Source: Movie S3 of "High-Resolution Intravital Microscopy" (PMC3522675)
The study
The authors build a two-photon laser-scanning microscope that scans the sample with many beams in a striped pattern (MB-SI-TPLSM), compare it with standard two-photon set-ups, and use it to image cells inside tissues, including lymph nodes of live mice.

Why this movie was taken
It is a time-lapse application of the method in a germinal center of the popliteal lymph node of a C57BL/6 mouse, 9 days after immunization with NP-CGG. Green: transferred B1–8+/+ Jκ−/− EGFP+/+ cells (NP-specific B cells). Purple/magenta: follicular dendritic cells (FDCs), stained in situ with an anti-CD21/CD35 Fab fragment coupled to ATTO590; CD21/CD35 are complement receptors that bind immune complexes on the FDC surface. Other cells are unlabelled. Excitation 860 nm. One panel: a 3D view, tilted in perspective, of a volume of 192×192×12 µm (480×480×7 voxels), with x and y axes at bottom left. One volume every 60 s; the printed clock runs from 0 to 17 min. Grid unit 19.24 µm.

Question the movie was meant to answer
How do the B cells and the CD21/CD35 label on FDCs behave over time, and how are they positioned relative to each other?

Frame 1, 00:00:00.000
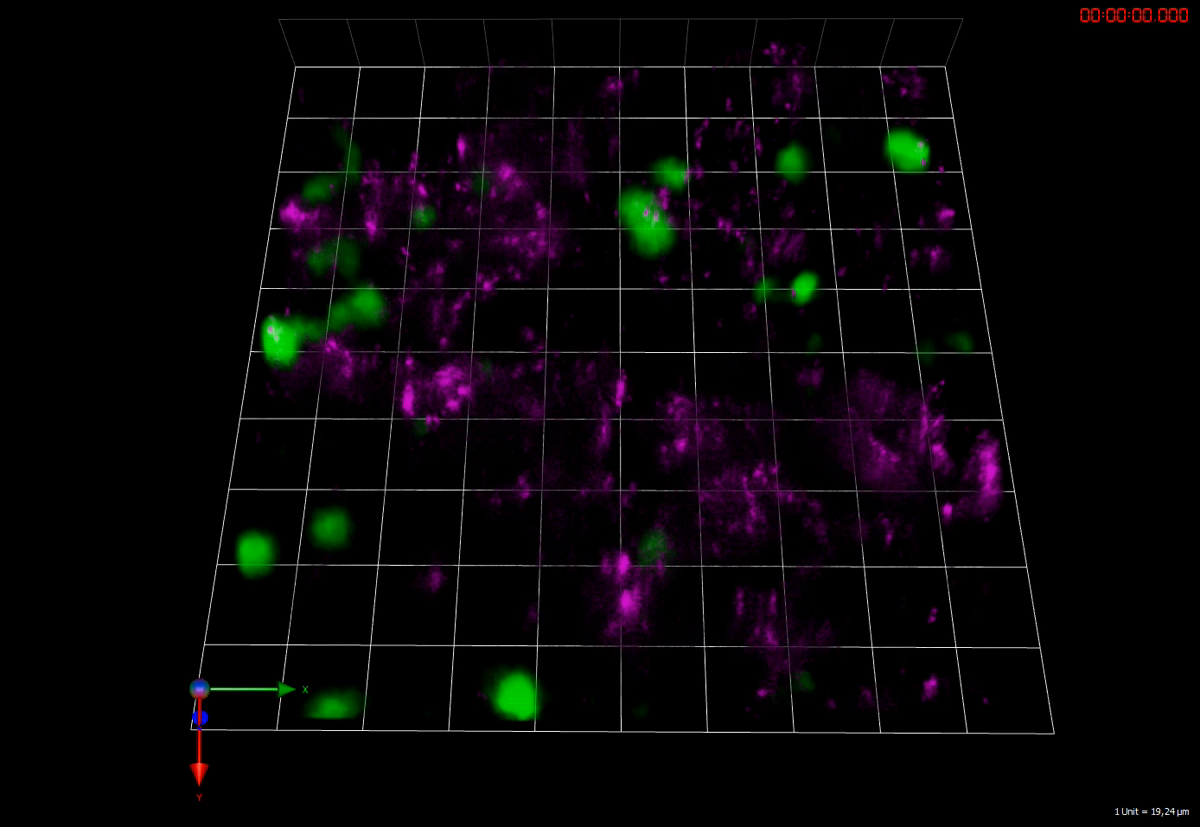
This is a germinal center nine days after immunization, where B cells compete for antigen displayed on a stromal scaffold. Follicular dendritic cells (FDCs) normally stay in place and hold immune complexes on their processes through CD21/CD35. B cells crawl among these processes, pull off antigen with their receptors and present it to helper T cells, which are unlabelled here. The transferred B cells carry the B1-8 heavy chain and lack Jκ, so they must use lambda light chains, a pairing that favours NP binding. The movie tests whether they move while the FDC label stays put, and how often the two meet.

At the start, the FDC label forms a broken meshwork of puncta and denser patches, as expected if receptors cluster along thin, branching processes. The dark gaps are probably packed with unlabelled lymphocytes. Around twenty EGFP-filled B cells are scattered through and beside this network; most are roundish and about 10 µm across, and dim ones may lie only partly inside the thin volume. At one edge, a bright body joins others through a narrow bridge, either a stretched migrating cell or touching neighbours. CD21/CD35 puncta overlie several B cells, suggesting contact, though overlap in depth or signal bleed-through could look the same. One frame cannot show motility.

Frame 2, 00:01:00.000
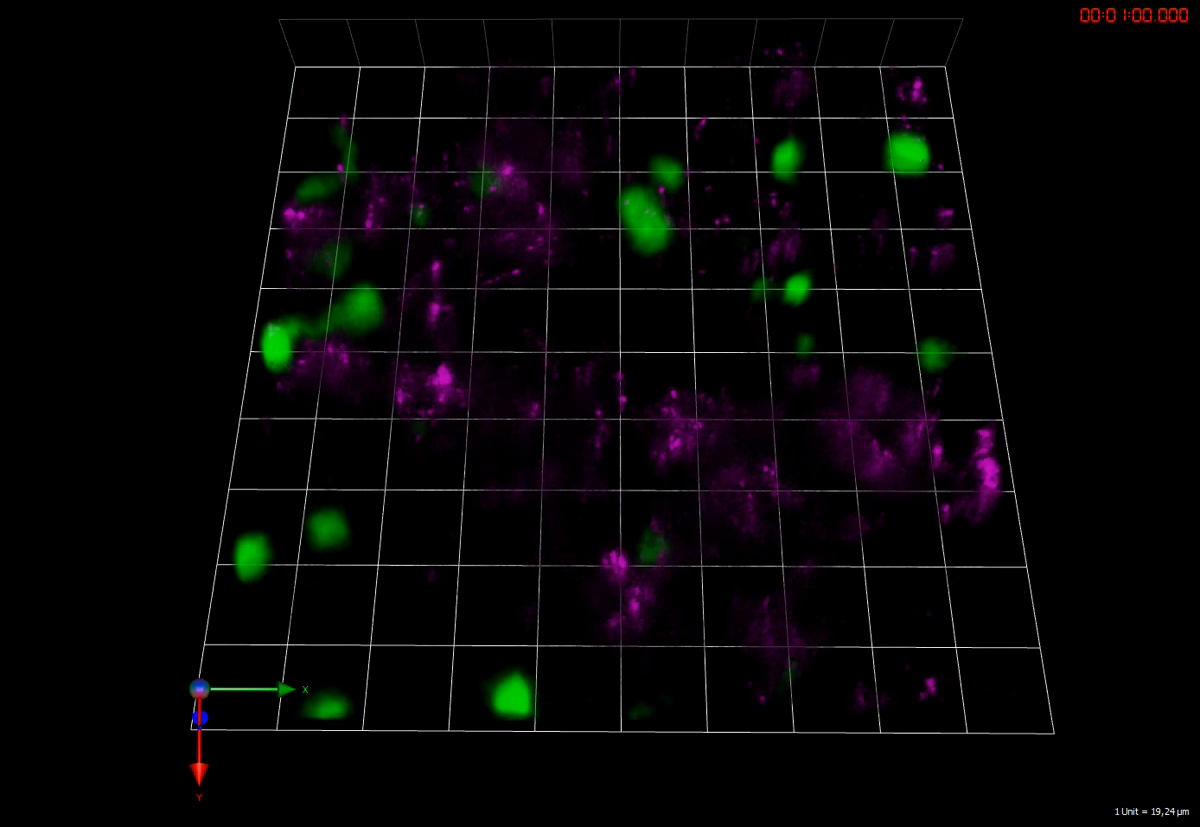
Most B cells barely travel in this minute, shifting only about 1–2 µm, which is hard to separate from slight tissue drift. Models built on two-photon data give germinal center B cells a mean speed near 7.5 µm/min, with a new direction every minute or two [PMC5165234], so these cells may be pausing or moving in depth. They are not inert: one in the upper right part of the network becomes more elongated, and the bridged pair at the edge stays joined while its inner body rounds up and brightens. Near the opposite edge, two faint signals give way to one brighter cell, probably because it moved further into the thin volume.

The main FDC patches hold their places, fitting an anchored scaffold, but their CD21/CD35 signal falls by about a third over the whole field while EGFP barely changes. Many small puncta fade, shift or appear. A loss shared by every patch points to dye bleaching or a slight focus change more than to single processes flexing as lymphocytes push past, though flexing could add to it. Most of the puncta over the left-edge B cell fade, leaving faint specks, and fewer overlie the large central body, so overlap in one frame is weak evidence for stable contact.

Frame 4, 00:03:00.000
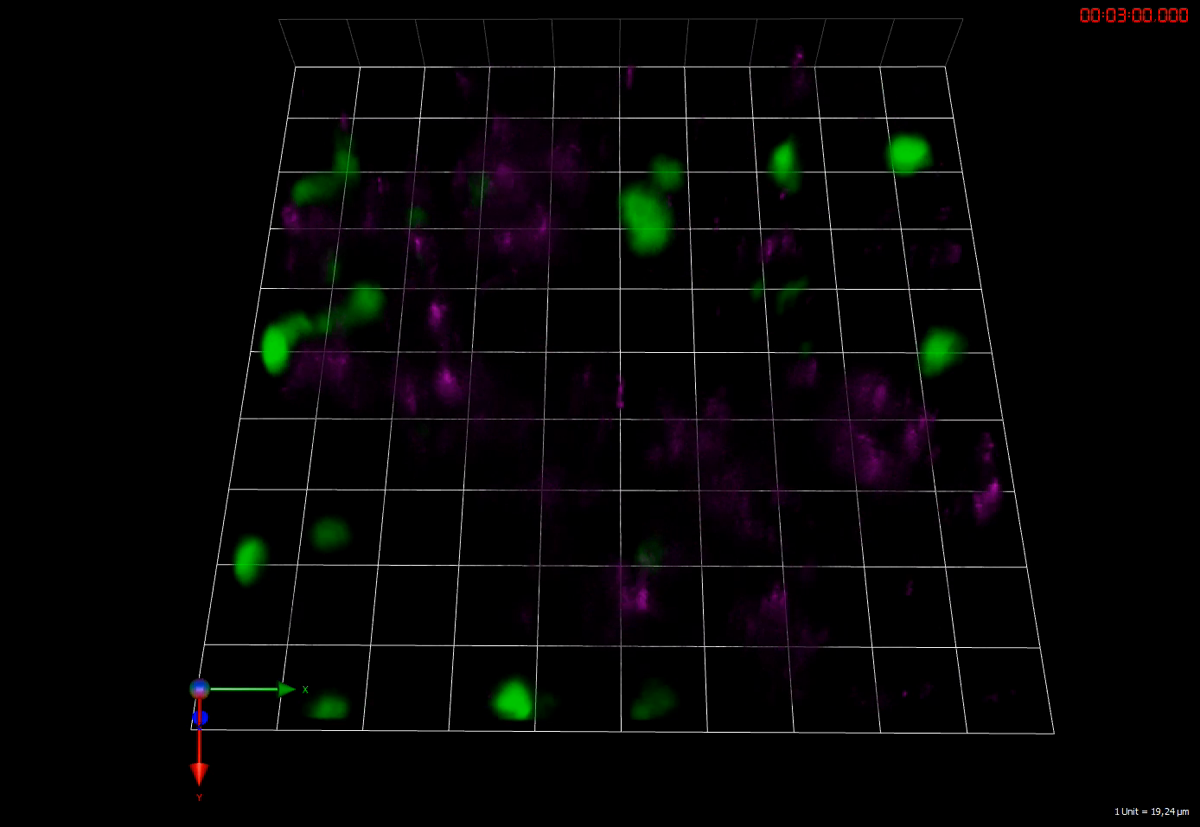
The B cells are changing shape within the network while most stay near where they began. The cell just outside the FDC patch near the right edge first pushes a dim lobe about 5 µm outward; a minute later it is rounder and brighter, but its brightest part has moved less than 1 µm, so this looks like a protrusion that extends and partly draws back, or a body filling in as it rises through the volume, rather than a completed step. A compact cell nearby is intact at two minutes, then only a thin, dim sliver, so it probably slipped out of the 12 µm volume; another gradually enters at the near edge. The bridge at the left edge persists and becomes beaded, which still fits either a stretched cell or a chain of neighbours.

The main FDC patches keep their positions, but CD21/CD35 signal halves across the field and most bright puncta vanish, while EGFP falls by only about a tenth. In the large patch the signal that remains is also hazier, as if fine processes had slipped out of focus. A small depth shift, perhaps with ATTO590 bleaching, explains this better than flexing of single processes; rapid receptor loss from every FDC is unlikely.

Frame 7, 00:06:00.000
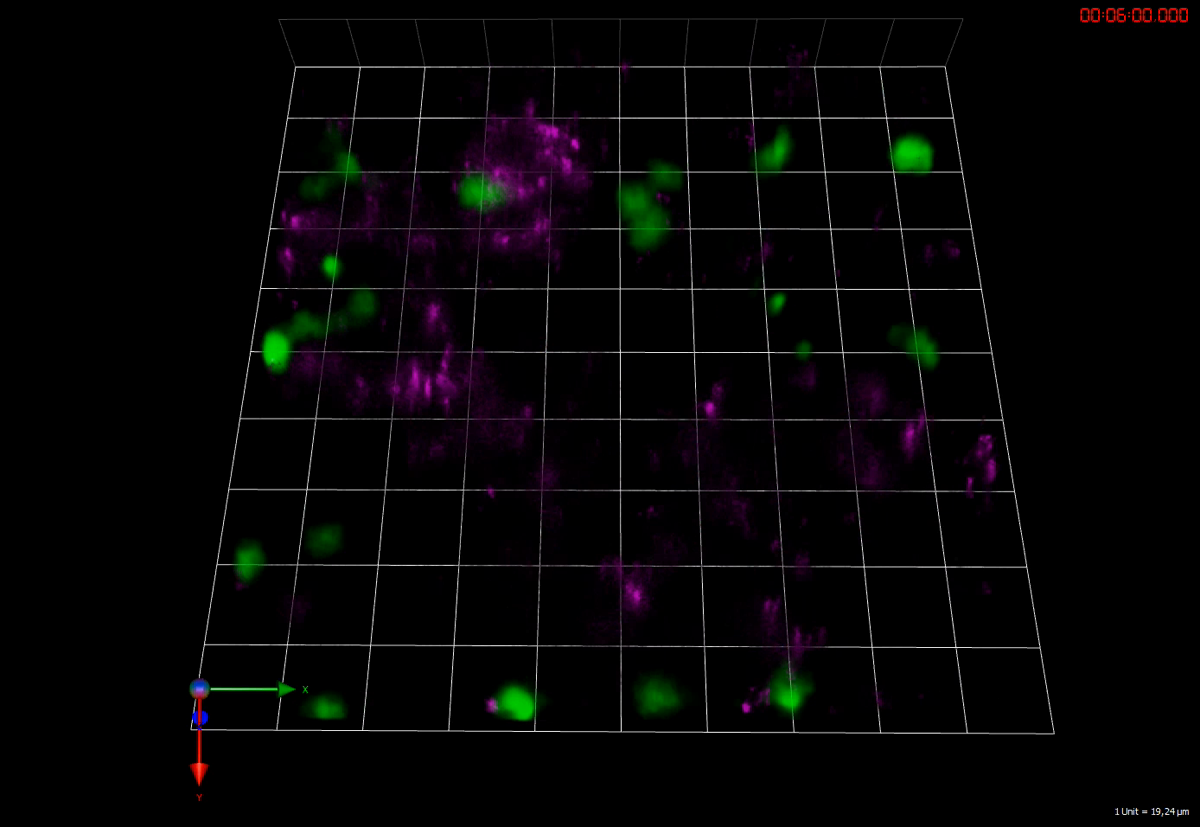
A B cell comes into view at the edge of the large FDC patch and stays there, which suggests a pause at antigen-bearing processes. Its EGFP grows from a faint smudge into a body about 10 µm across in three minutes with little lateral travel, so it is probably rising into the thin volume. A dim lobe overlaps the CD21/CD35 puncta, consistent with probing, though contact is not proven.

Elsewhere, the right-edge cell nearly vanishes at four minutes; by six, a cell with a dim lobe lies about 5 µm inward, either the same cell or another. A new cell appears at the near edge mainly within the last minute. The large central body dims and resolves into two lobes, probably adjacent cells.

CD21/CD35 puncta return strongly in the large patch, which roughly doubles its signal and gains most along the rim away from this B cell. The right-hand patch instead keeps its outline while losing half of its remaining signal. Bleaching alone cannot restore label in one place, so an uneven depth shift fits better, lifting one part of the network into the volume as another leaves it.

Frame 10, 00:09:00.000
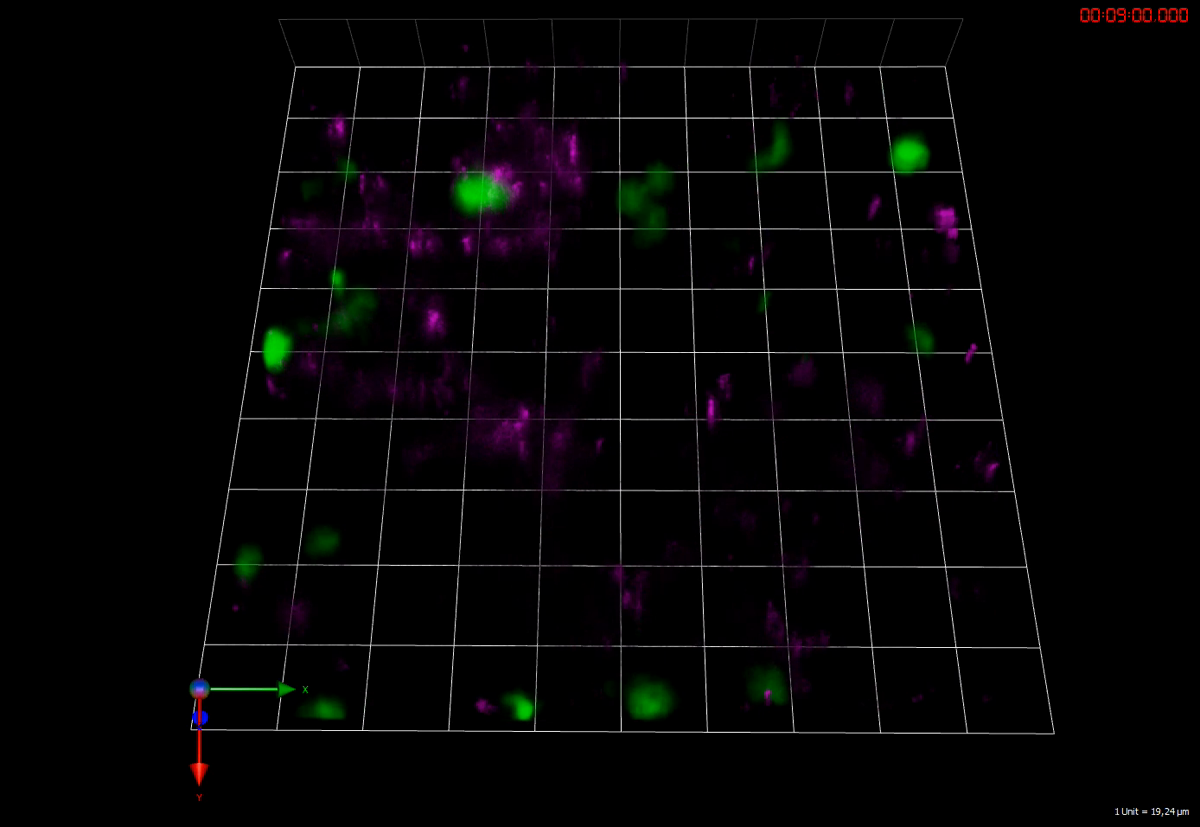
The B cell at the edge of the large FDC patch stays beside the antigen-bearing scaffold. Its EGFP body fills out over three minutes without clear sideways travel, and CD21/CD35 puncta still border its inner side. This prolonged stay fits antigen sampling, though EGFP cannot report antigen uptake.

Other B cells change shape or reposition. The cell toward the upper right stretches from about 14 to 18–19 µm and curves into a crescent, the shape of a lymphocyte crawling or reaching between neighbours, with CD21/CD35 puncta close to its concave side until eight minutes. At the near edge, one loses its bright part as its dim body shifts about 4 µm; another shrinks to a crescent and draws away from a CD21/CD35 spot, so their closeness did not last. The left-edge bridge breaks, leaving its bright end cell in place, which favours a chain of neighbours over one stretched cell. The central body shows three lobes, probably three cells, and dims.

CD21/CD35 flares in several central patches at seven minutes, then fades, while an adjacent patch dims and the right-hand and near patches halve. This uneven change argues against a uniform detection shift; local process movement or uneven depth shifts are likelier.

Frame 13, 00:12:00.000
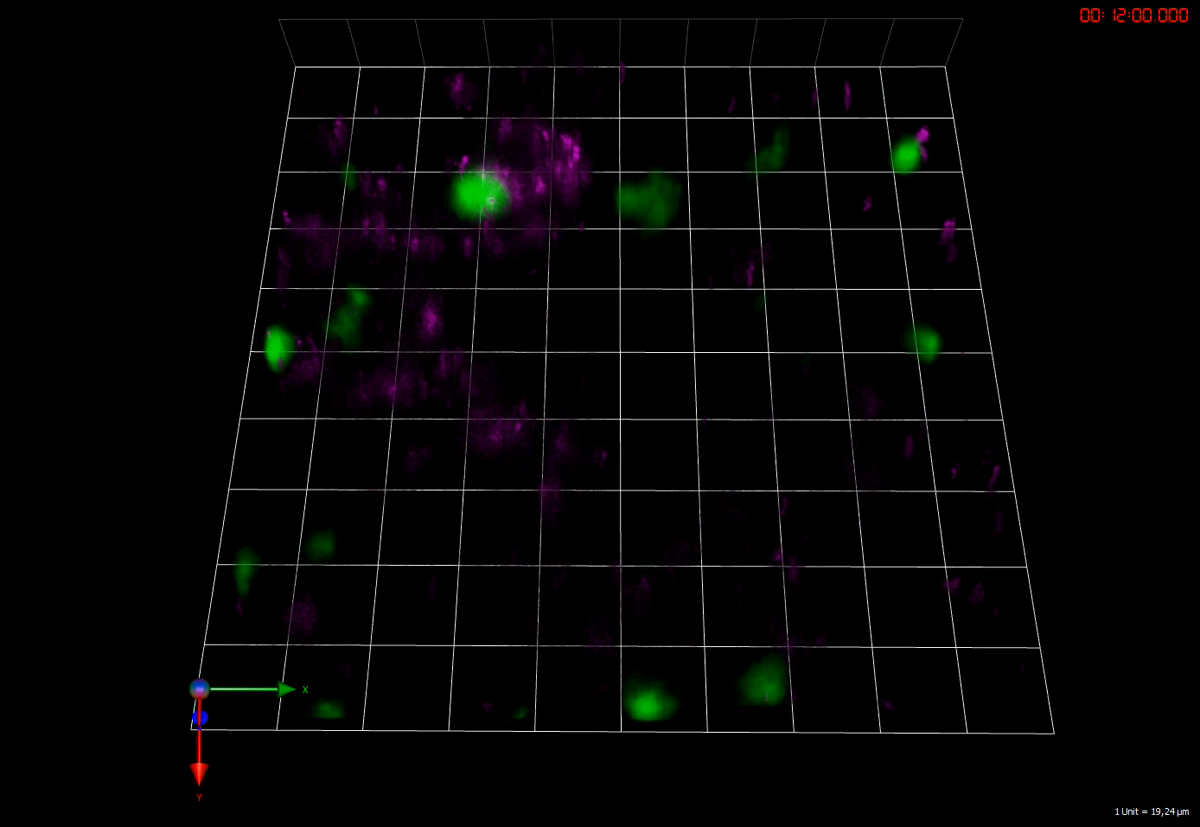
The B cell at the edge of the large FDC patch holds its position for another three minutes, so it now looks like a sustained pause beside displayed antigen. Its dim inner lobe fills with EGFP and the cell rounds up to about 13 µm, while CD21/CD35 puncta border and overlie its inner side. This fits continued engagement, though depth overlap remains possible.

Other B cells remodel. Near the left edge, a small bright tip beside a dim body joins it and shifts about 8 µm, while the last thin strand between that body and the bright edge cell disappears. The tip may therefore be a protrusion of the same cell. The central lobes merge into one mass nearly 20 µm wide, wide for a single lymphocyte; crowded cells still fit, but my count of three is less secure. The near-edge crescent almost disappears in the last minute, probably leaving the volume.

The FDC label no longer behaves as one scaffold. The large left-hand patch keeps its place and brightness, but the central and right-hand patches are now almost dark and the near ones keep about a third of their nine-minute signal. Uneven drift in depth would do this; label bleaching or uptake by FDCs could contribute. Isolated puncta come and go, and some may sit on unlabelled B cells, since mouse B cells also carry CD21/CD35 [PMC8072117].

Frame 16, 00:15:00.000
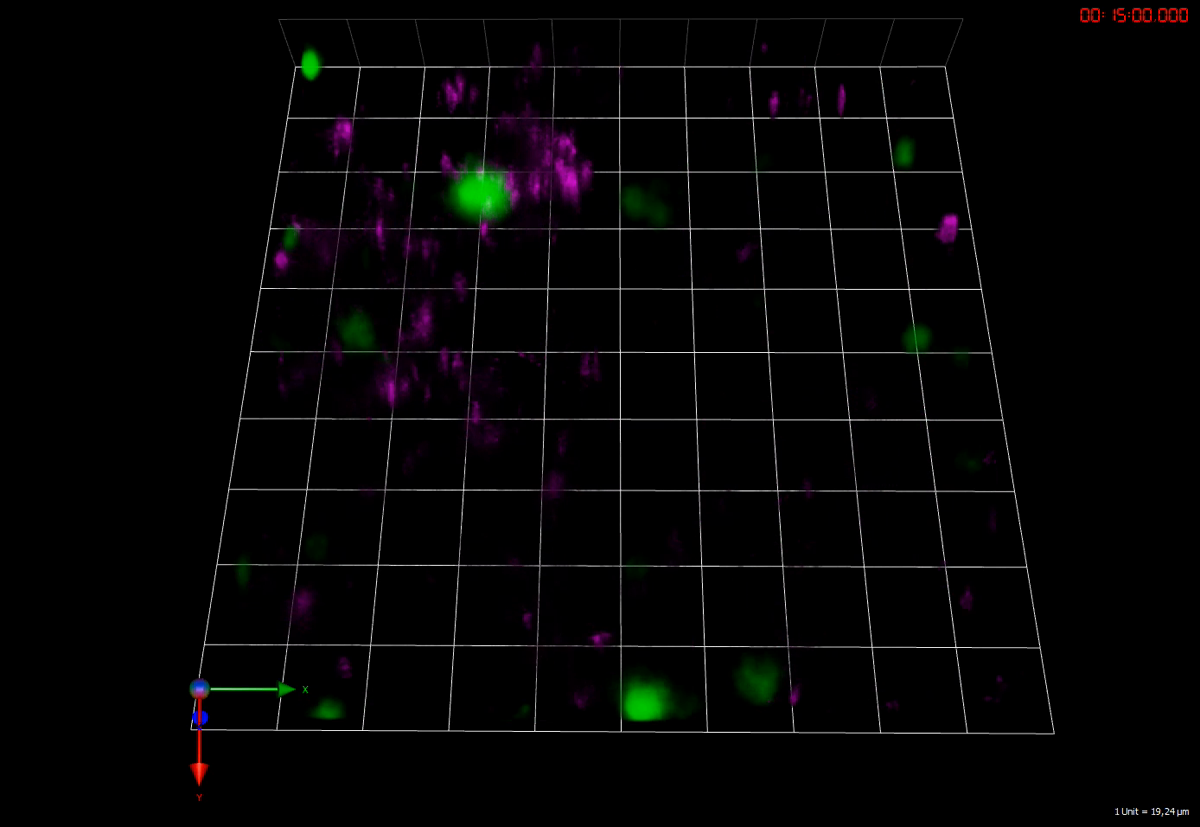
The B cell at the large FDC patch still holds its place, eleven minutes after its EGFP first stood out, while neighbours come and go. A dim lobe extends from its far side at 13 minutes and is gone a minute later, either a brief protrusion or a second cell passing in depth. CD21/CD35 puncta keep bordering its inner side. Its body is about 14 µm across, with the bright signal probably widening it, so one large, activated B cell is enough to explain it.

Two abrupt changes share one minute: by 13 minutes the long-lived corner cell, which had stayed round and in place, collapses to a thin remnant, while a near-edge cell doubles its EGFP and becomes one of the brightest in the field. A small depth shift would do both at once. Near the left edge, the tip and body round up into one compact cell, supporting a retracted protrusion. The bright cell beside it fades stepwise and is gone by 15 minutes, and a bright cell enters at the far corner mostly within the last minute. The central mass dims into two lobes, which fits crowded cells slipping partly out of the volume.

In the surviving left-hand network, CD21/CD35 puncta brighten together at 13 minutes, dim at 14 and brighten again, which is flicker rather than remodelling.

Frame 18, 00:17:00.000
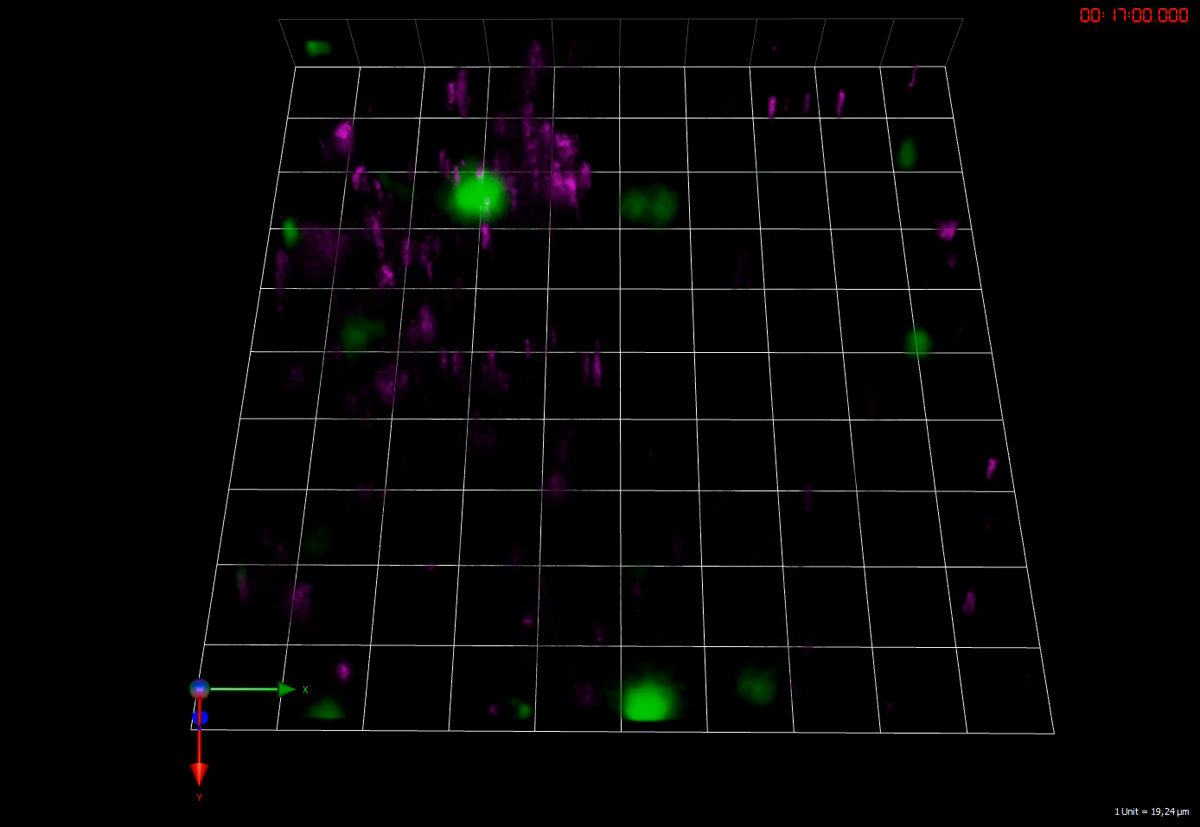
The B cell beside the large FDC patch keeps its position to the end, thirteen minutes after its EGFP first stood out, with CD21/CD35 puncta still bordering and overlying it. Its long stay next to displayed antigen fits sustained engagement, but antigen transfer is unmeasured.

Other B cells remain active. Within the left part of the network, a dim cell narrows, then in the last minute spreads a lobe about 4 µm toward a neighbouring CD21/CD35 patch, probably probing or starting to crawl. The far-corner cell dims and shifts about 5 µm, mostly in the first minute, but is still in view. The two-lobed central mass brightens and its lobes separate more clearly; this favours two adjacent cells that stayed rather than left.

A row of CD21/CD35 puncta flares at 16 minutes, with a faint EGFP body among them that is gone a minute later; tissue or processes dipping briefly into the volume would show both together. FDCs are also known to cycle immune complexes between internal vesicles and their surface [PMC8072117], but that would not bring a B cell along. Only the left-hand network still shows its patches; the right-hand and near ones are dark. Across the movie, B cells mostly jostle, pause or fade in and out of a thin volume whose FDC content also changes.

